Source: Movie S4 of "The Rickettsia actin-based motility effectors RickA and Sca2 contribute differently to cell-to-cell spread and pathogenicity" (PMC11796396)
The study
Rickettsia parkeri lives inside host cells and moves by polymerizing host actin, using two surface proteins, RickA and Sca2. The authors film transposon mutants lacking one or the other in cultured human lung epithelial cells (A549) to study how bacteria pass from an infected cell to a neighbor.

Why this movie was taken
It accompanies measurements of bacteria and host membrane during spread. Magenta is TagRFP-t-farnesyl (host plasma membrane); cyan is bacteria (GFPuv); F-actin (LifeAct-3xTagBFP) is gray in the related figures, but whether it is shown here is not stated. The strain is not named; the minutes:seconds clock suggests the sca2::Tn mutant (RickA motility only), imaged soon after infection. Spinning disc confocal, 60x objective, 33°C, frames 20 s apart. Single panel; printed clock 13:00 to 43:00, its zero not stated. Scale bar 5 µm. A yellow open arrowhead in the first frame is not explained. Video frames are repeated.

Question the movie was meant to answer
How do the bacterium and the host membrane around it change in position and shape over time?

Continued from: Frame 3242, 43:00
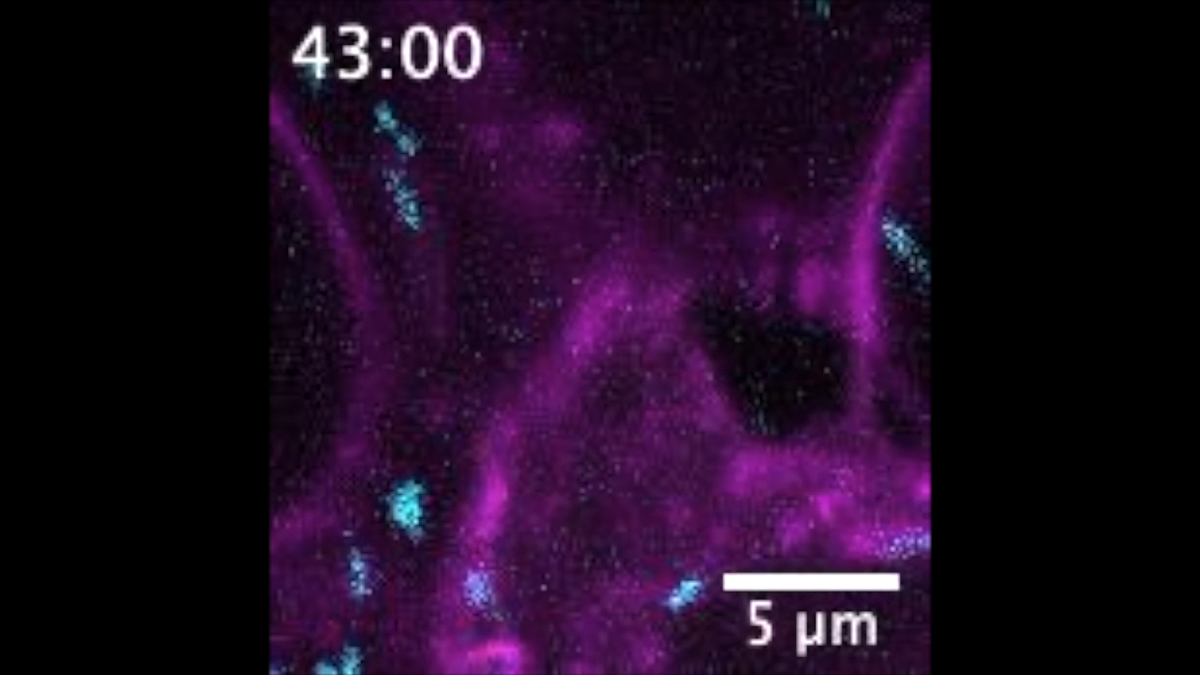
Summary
*Rickettsia parkeri* uses host actin to reach the cell edge, then depends on membrane remodelling to pass into a neighbour. The clock wraps past one hour, so the movie covers 90 minutes. The bacterium marked by the arrowhead lies unwrapped in the donor at 13:00, runs on a curved actin tail from about 15:20, stalls at the edge by 17:40 and is probably the rod beyond the border at 19:40. From then on donor farnesyl covers it, as expected in a protrusion. Until about 48:00 it repeatedly advances and slips back by 1-3 µm, as if actin assembly and membrane tension alternately prevailed. By 58:00 the actin tail has largely faded. A membrane thread about 6 µm long links it to the donor until about 1:13:00, gains a free, knobbed end by 1:15:00-1:19:00, and recoils toward the bacterium from about 1:22:00. The bacterium ends in the weakly labelled neighbour, probably engulfed, with its donor membrane coat fading. RickA-driven motility fits the curved paths, but the strain remains unproven.

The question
Mostly answered. The bacterium moves from the donor interior to several micrometres beyond its border, then fluctuates beside a folding donor margin (25:20, 31:20). The membrane around it changes from none (13:00), to a protrusion covering rod and actin tail (19:40 to about 50:00), to a coat on a narrow stalk (1:09:20), to a detached, recoiling remnant (1:32:00). By 1:43:00 the coat is barely detectable. Scission is well supported by the recoiling end, but its exact moment is not seen, and an earlier apparent break (51:20 to about 58:00) was probably a link too thin to see. Double-membrane engulfment and vacuole escape are not shown, because the neighbour is weakly labelled and the fading coat could be breakdown, thinning or focus.

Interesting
1. The protruding bacterium slips back and recovers (retreat by 31:20, advance by 32:40, retreat by 35:00). Protrusion growth may be a reversible contest between actin assembly and membrane tension. Moderately sure, as tilting contributes. Test: volumetric imaging while altering tension or inhibiting Arp2/3.

2. The membrane thread stays attached for at least 13 minutes after the actin tail fades, then its free end travels about 4 µm toward the bacterium in roughly 10 minutes. Scission may therefore be a separate, slow step, perhaps driven by donor pulling or neighbour endocytosis, followed by uptake of the remnant. Fairly sure of the thread and recoil, less of the cause. Test: laser-cut the thread for recoil, and deplete dynamin or clathrin in each cell separately.

3. The farnesyl coat fades over the last 20 minutes although the donor border has not dimmed to match. This could be the start of vacuole escape, which in *R. parkeri* is helped by the phospholipase Pat1 (PMC9237051). Uncertain, as focus and membrane thinning could do the same. Test: a neighbour-cell membrane label, a cytosolic probe that reports vacuole rupture, and a *pat1* mutant.

4. Bacteria in the neighbour tumble without visible tails while donor bacteria run early on. Recipient actin, bacterial state or time since entry could differ, but the recipient may simply lack the actin probe. Uncertain. Test: label actin in both cells and compare *rickA* and *sca2* mutants.

